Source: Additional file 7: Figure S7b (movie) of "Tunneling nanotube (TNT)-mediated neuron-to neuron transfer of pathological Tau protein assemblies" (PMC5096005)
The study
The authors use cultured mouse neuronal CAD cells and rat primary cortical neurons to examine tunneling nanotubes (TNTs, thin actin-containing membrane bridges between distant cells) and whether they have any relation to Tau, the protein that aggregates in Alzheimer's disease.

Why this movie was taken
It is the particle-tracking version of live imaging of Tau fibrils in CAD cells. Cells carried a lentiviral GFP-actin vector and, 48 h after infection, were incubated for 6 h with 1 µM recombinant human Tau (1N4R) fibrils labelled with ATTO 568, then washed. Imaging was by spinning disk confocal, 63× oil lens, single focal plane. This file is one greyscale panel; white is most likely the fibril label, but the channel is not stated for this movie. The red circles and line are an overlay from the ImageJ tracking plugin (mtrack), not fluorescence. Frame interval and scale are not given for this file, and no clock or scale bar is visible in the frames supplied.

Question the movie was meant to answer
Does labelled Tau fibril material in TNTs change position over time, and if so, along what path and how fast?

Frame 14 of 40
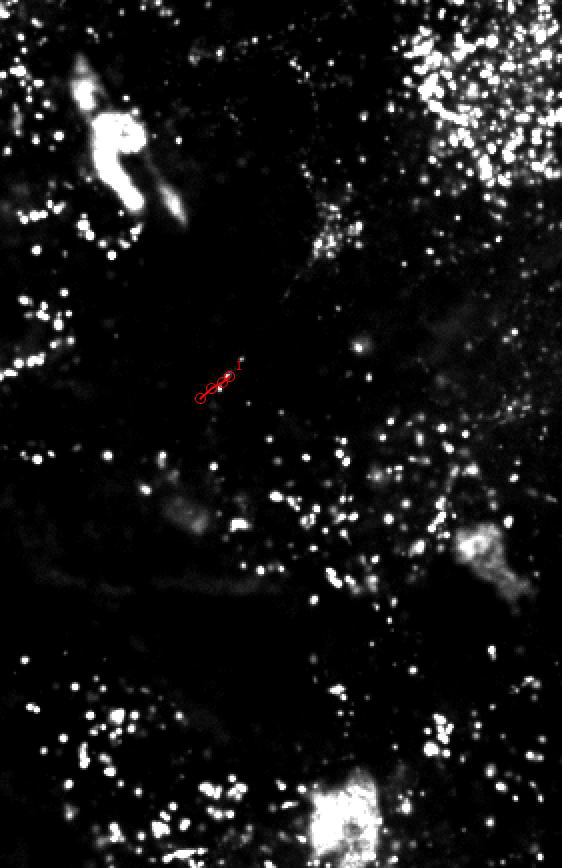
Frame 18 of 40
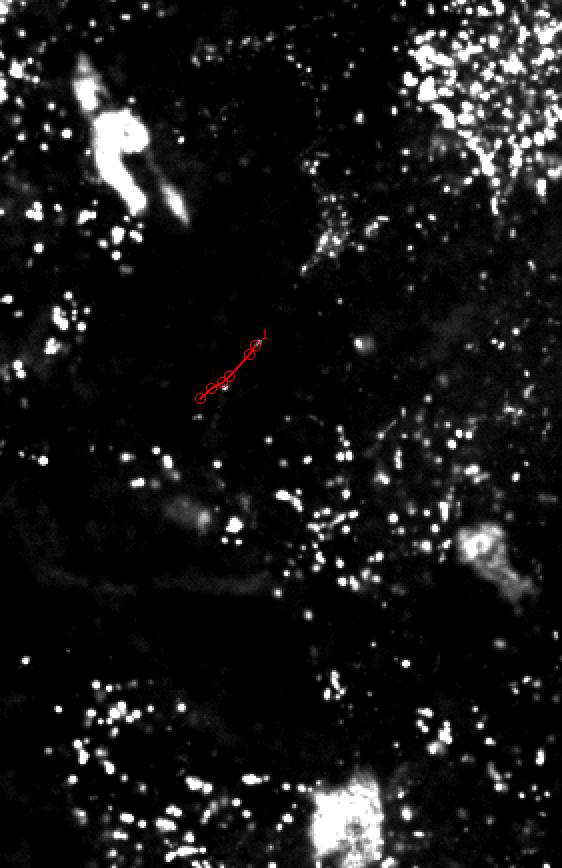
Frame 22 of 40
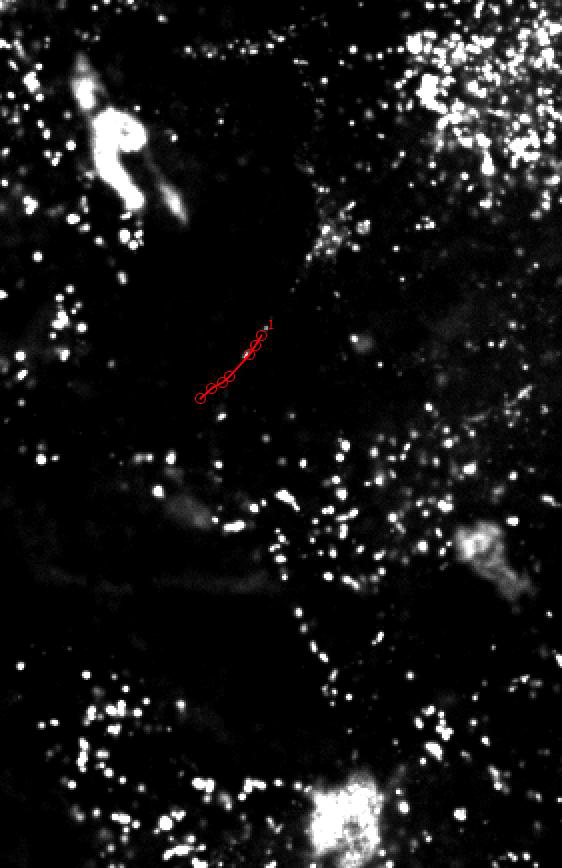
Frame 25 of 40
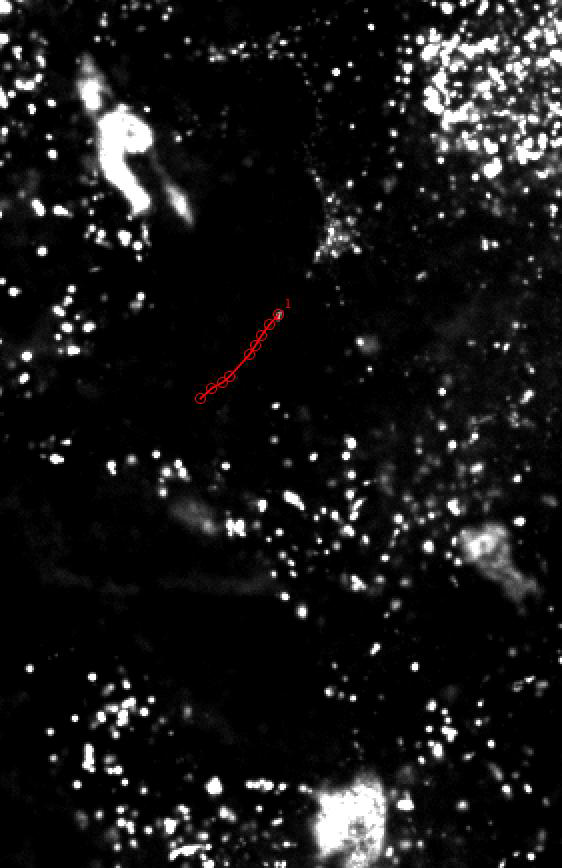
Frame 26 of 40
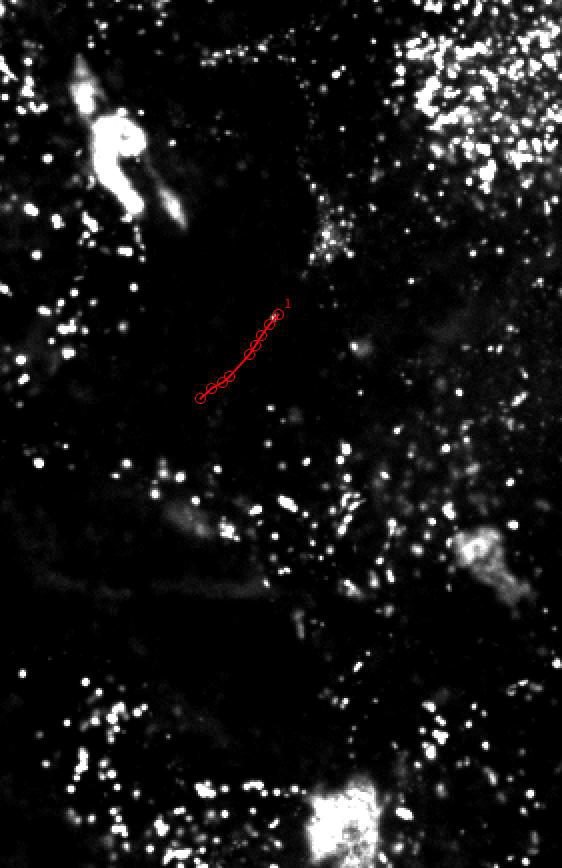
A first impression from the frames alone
Carriers pass and meet on one thin line without blocking one another. The first tracked punctum most likely overtakes a fainter one in frames 14-17. The bright companion later comes up to the dimmer marked carrier, overlaps with it around frames 25-27, and the two separate again by frame 28 in the same order. In other work, thin nanotubes are narrow compared with vesicles, and nanotubes between neuronal cells can be bundles of finer tubes. Passing could therefore mean parallel tubes in a bundle, cargo on the outside of the membrane, or a process wide enough for two carriers side by side. The movie cannot choose, but passing constrains the geometry of the bridge.

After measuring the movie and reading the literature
One Tau spot probably overtakes another on a nanotube
On one thin bridge between two neuron-like cells, a bright spot of labelled Tau fibrils probably ran past a dimmer one, and later a second bright spot overlapped the same dim spot before they separated; why they can do this was not tested.

This is one bridge in one recording. The tests that would settle it (faster imaging, a z-stack, a second bridge, a surface quench, a tubulin label) cannot be run on these files.

The first reader saw two meetings of Tau spots on one thin line. Both are there (2 of 2). Additional file 11 is the same recording without the red tracking line. After removing stage jitter I straightened the bridge and fitted each spot.

Three carriers matter: bright A, bright B and dim C. Until frame 14, B trails C. In frame 15 they form a two-lobed spot. In frame 16 a dim spot remains there and a bright one is 36 pixels ahead. The dim spot keeps roughly C's brightness through frame 22. Keeping the order would need B to fall to 0.61 and C to rise to 1.63 of their brightness together; isolated spots elsewhere do so in 1.5% and 5.8% of steps. I read this as an overtake, about 75% likely.

Evidence against is real. The two lobes in frame 15 are equally bright, so the crossing itself is not identified. From frame 14 to 16 the two brightnesses drift towards each other. My order fit favoured the bright spot ahead in frame 15, but did not discriminate in frame 14, where the order is plain. A new spot could have come into focus as B vanished (about 13%).

In the second meeting A catches C, they blend in frames 25-26, and C leaves ahead. The frame 25 fit puts A ahead, frame 26 cannot tell; a brief crossing is an even bet.

Geometry is untested. The authors' tubes are 0.40-0.46 um wide, and cryo-electron work on this cell line shows apparently single nanotubes to be bundles of 2-11 tubes with ~109 nm vesicles (PMC6341166). Passing is what that structure would allow, so the constraint is mild. Outer-surface cargo, and a retracting process in place of a nanotube, stay open.

With the paper's kymograph axes (19.2 um, 3'49), B's longest step would be about 8 um in 6 s. That speed stands or falls with the overtake. A's two largest steps, about 0.5 um/s, do not depend on it and also exceed the 1.3-4.5 um/min plotted as track speeds, though those are averages and mine are single steps. Motor and track were not tested. If the overtake is right, the tracking line switches from B to C; arrowhead 2 of the 'same object' appears to lie on A.

The paper plots these traces in Figure S7c without describing passing. What is left as new is one probable overtake by a Tau carrier, a modest addition to known bundle structure.

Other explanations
(1) The bright spot at 78 in f16 is a new object coming into focus while B vanishes. For: faint spots sit near 72 in f14-15 and the bridge moves. Against: both must happen in one frame with similar flux, and C does not take up B's flux. ~13%. Needs a z-stack.
(2) Identity swap: C leaps, B stays, brightness changes. For: fluxes do drift together and f15 lobes are equal. Against: ~1 in 1,000 under the free-spot null, which assumes independence. ~8%.
(3) Fusion then fission with exchange of label. Not testable. ~4%.
(4) Overlay, drift or compression artefact. Rejected: present without overlay; drift is at most ~4 px against a 37 px step.
(5) Geometry: cargo on the outer membrane ~15%, other ~10%. Not excluded; no surface quench.
(6) The bridge is a retracting cell process and not a TNT, ~25%: the lower attachment moves and the actin line fades. Compatible with the overtake.

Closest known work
Nearest opened: PMC6341166 (passages). Same: CAD cells, TNTs that look single, vesicles inside and between tubes; explains how carriers could pass. Differs: bundle structure from frozen or fixed cells, live mitochondria one-way at 0.05 um/s, no Tau, no overtaking in the passages read. What is left as new: one probable live overtake of a Tau carrier on one CAD bridge.
PMC5096005 (source, opened): same recording; traces plotted, passing not described.
PMC8291706 (passages): alpha-synuclein in lysosomes transferred by TNTs; no passing in the passages read.
PMC6334941 (passages): theory of one solid body in a membrane tube, with bulging.
PMC11011538 (abstract opening only): bidirectional mitochondrial transport in B-cell nanotubes.
Searches gave no report of overtaking Tau carriers; they cover titles and abstracts only.

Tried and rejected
Tracking on the overlay file: the red line hides spots, so file 11 was used. Debris region 'R' as drift reference: sticks at zero vertical shift; two others agree. Order fit as proof of crossing: undecided in f14 (control) and f26, weak in f28, so only supporting. Actin cross-sections to count strands: broad, but contaminated by neighbouring protrusions and compression blocks; several profiles peaked at the window edge, so neither width nor strand number is used. Sideways offset as proof of parallel tubes: the bridge itself shifts ~1 px between frames. Primary-neuron movies: no followable puncta.

